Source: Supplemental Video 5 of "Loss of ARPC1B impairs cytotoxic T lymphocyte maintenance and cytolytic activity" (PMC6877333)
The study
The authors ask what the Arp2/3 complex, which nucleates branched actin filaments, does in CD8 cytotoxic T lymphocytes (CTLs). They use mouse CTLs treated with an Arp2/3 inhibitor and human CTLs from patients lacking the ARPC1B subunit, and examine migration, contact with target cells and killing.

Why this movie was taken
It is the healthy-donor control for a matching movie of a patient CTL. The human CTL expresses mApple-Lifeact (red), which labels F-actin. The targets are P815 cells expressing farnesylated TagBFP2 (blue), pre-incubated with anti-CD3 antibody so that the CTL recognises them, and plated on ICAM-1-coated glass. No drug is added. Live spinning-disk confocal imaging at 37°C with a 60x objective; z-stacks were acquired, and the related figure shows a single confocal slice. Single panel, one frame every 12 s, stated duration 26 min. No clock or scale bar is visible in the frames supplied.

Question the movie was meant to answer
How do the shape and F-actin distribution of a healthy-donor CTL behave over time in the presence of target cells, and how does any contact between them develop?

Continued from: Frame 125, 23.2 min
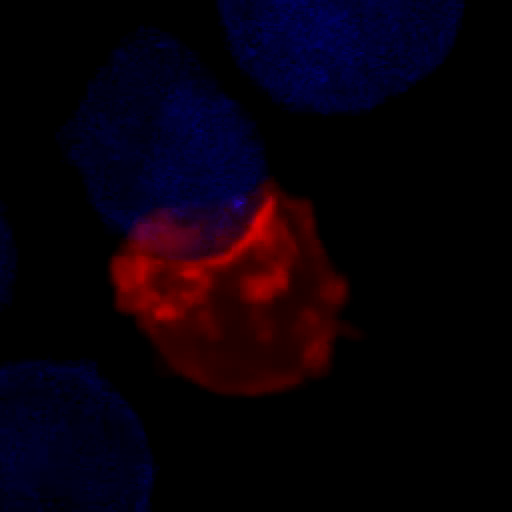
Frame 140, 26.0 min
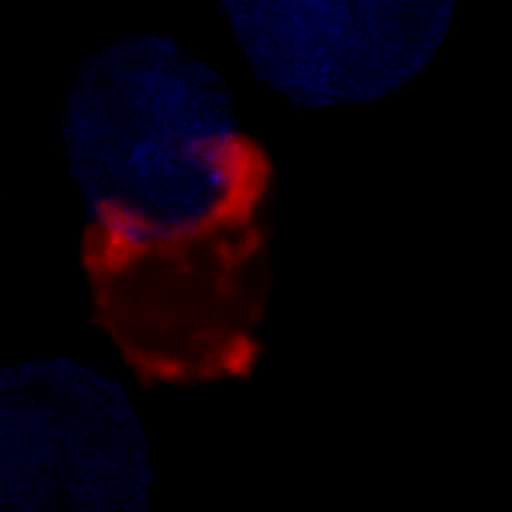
The CTL tightens its hold by growing a large F-actin-rich arm around the P815 cell's flank, while its synapse lasts to the end of the movie. By 24.1 min Lifeact leaves the sheet over the target and gathers at the far shoulder, which climbs into the gap beside the second P815 cell by 24.7 min and thickens by 25.1 min, probably through Arp2/3-driven assembly. The second target's pointed process retracts after nearing the arm, so no lasting attachment is seen. By 26.0 min the arm condenses into a crescent hugging the first target.

Behind it, the body swings back under the target and rounds around a dim, probably nuclear, interior; F-actin gathers at the rear, perhaps for contraction. The mid-interface dims below both shoulders from 24.3 min, partly refills at 24.9-25.1 min, and is dim again to 26.0 min. This is the longest-lasting dim centre of the movie and suggests clearance, still partial and fluctuating.

The target's visible section shrinks by about 12%, while a neighbour's changes by only 3%. The arm may be squeezing it or drawing it out of the optical plane, or it may be losing volume. Without blebbing, fragmentation or abrupt loss of TagBFP2, this is not evidence of killing.

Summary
A CTL uses actin assembly, probably branched by Arp2/3, to probe, attach and spread, while adhesion holds the target and contraction probably moves the body. From 0 to 1.5 min this already polarised cell withdrew its F-actin-rich tip from the gap between two P815 cells, reoriented it and probed the nearer one. A point touch became a side-on contact by 1.9 min, widened by 2.4 min and became an actin-rich early synapse by about 3.2 min. The body stretched away at 3.9 min, then was drawn into a compact wedge by 7.1 min.

The contact then persisted while its actin pulsed. Lifeact-rich sheets spread over the target edge and withdrew about every 1.7 min, with peaks near 3.9, 5.1, 6.7, 8.4, 10.0, 11.8, 13.5, 15.3, 17.0, 18.3 and 20.2 min. From about 9 min, F-actin within the body was highest when the sheet was smallest. From about 15 min the contact curved into a cup. At 26.0 min dense shoulders embraced the target across a fainter middle, and the target's visible section had shrunk. No target death was evident.

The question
The movie answers clearly for shape and contact. This healthy-donor CTL stays polarised and continually remodels its protrusions, attaches within about 2 min (0.0 versus 2.4 min), spreads into a broad interface (9.5 min) and keeps it, as an increasingly cupped contact, to 26.0 min.

It answers only partly for synaptic actin organisation. F-actin concentrates at the contact. The ring near 17.0 min, enclosing a zone with only CTL-interior levels of Lifeact, and the dim mid-interface at 20.0-20.6 min and for most of 24.3-26.0 min suggest central clearance that is repeated but short-lived. In mouse CTLs the centre clears within about 1 min of contact and refills after secretion (PMC4448150); here no lasting clearance is seen before 16 min. One cell cannot show that Arp2/3 causes this, granules are unlabelled, and killing is not shown.

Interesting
1. The actin sheets recur rhythmically, about every 1.7 min between 7 and 20 min, out of phase with F-actin in the body and without loss of contact. Neighbouring P815 cells show no such rhythm, so movement of the whole focal plane is unlikely, but rocking of the CTL through the slice is possible. In mast cells, cortical actin waves cycle through Cdc42, formins and Arp2/3, with competition for active Cdc42 rather than for actin monomer (PMC11378572); whether that applies here is a guess. Full z-stacks with calcium, Cdc42 and Arp2/3 reporters, across many cells, would test it.

2. The TagBFP2 spot at the contact can be followed without a break from 0.0 min, before attachment, to 26.0 min. It is therefore a pre-existing target structure, perhaps an endosome or membrane fold, not membrane pinched by the CTL. A separate speck inside the CTL at 18.0-19.1 min could be acquired target membrane, but its origin is not seen. Faster z-stacks with endosome and surface-membrane markers would help.

3. The flat interface becomes a deep cup, F-actin also gathers at the CTL rear, and the target's visible section falls by about a fifth between 17.0 and 26.0 min. The CTL may be exerting force, which contributes to perforin pore formation in other work (PMC10869718). The cupping is clear; force is a guess, since the target may change shape, leave the plane or lose volume itself. Myosin imaging and inhibition, a death reporter and deformable target-like beads would test it.

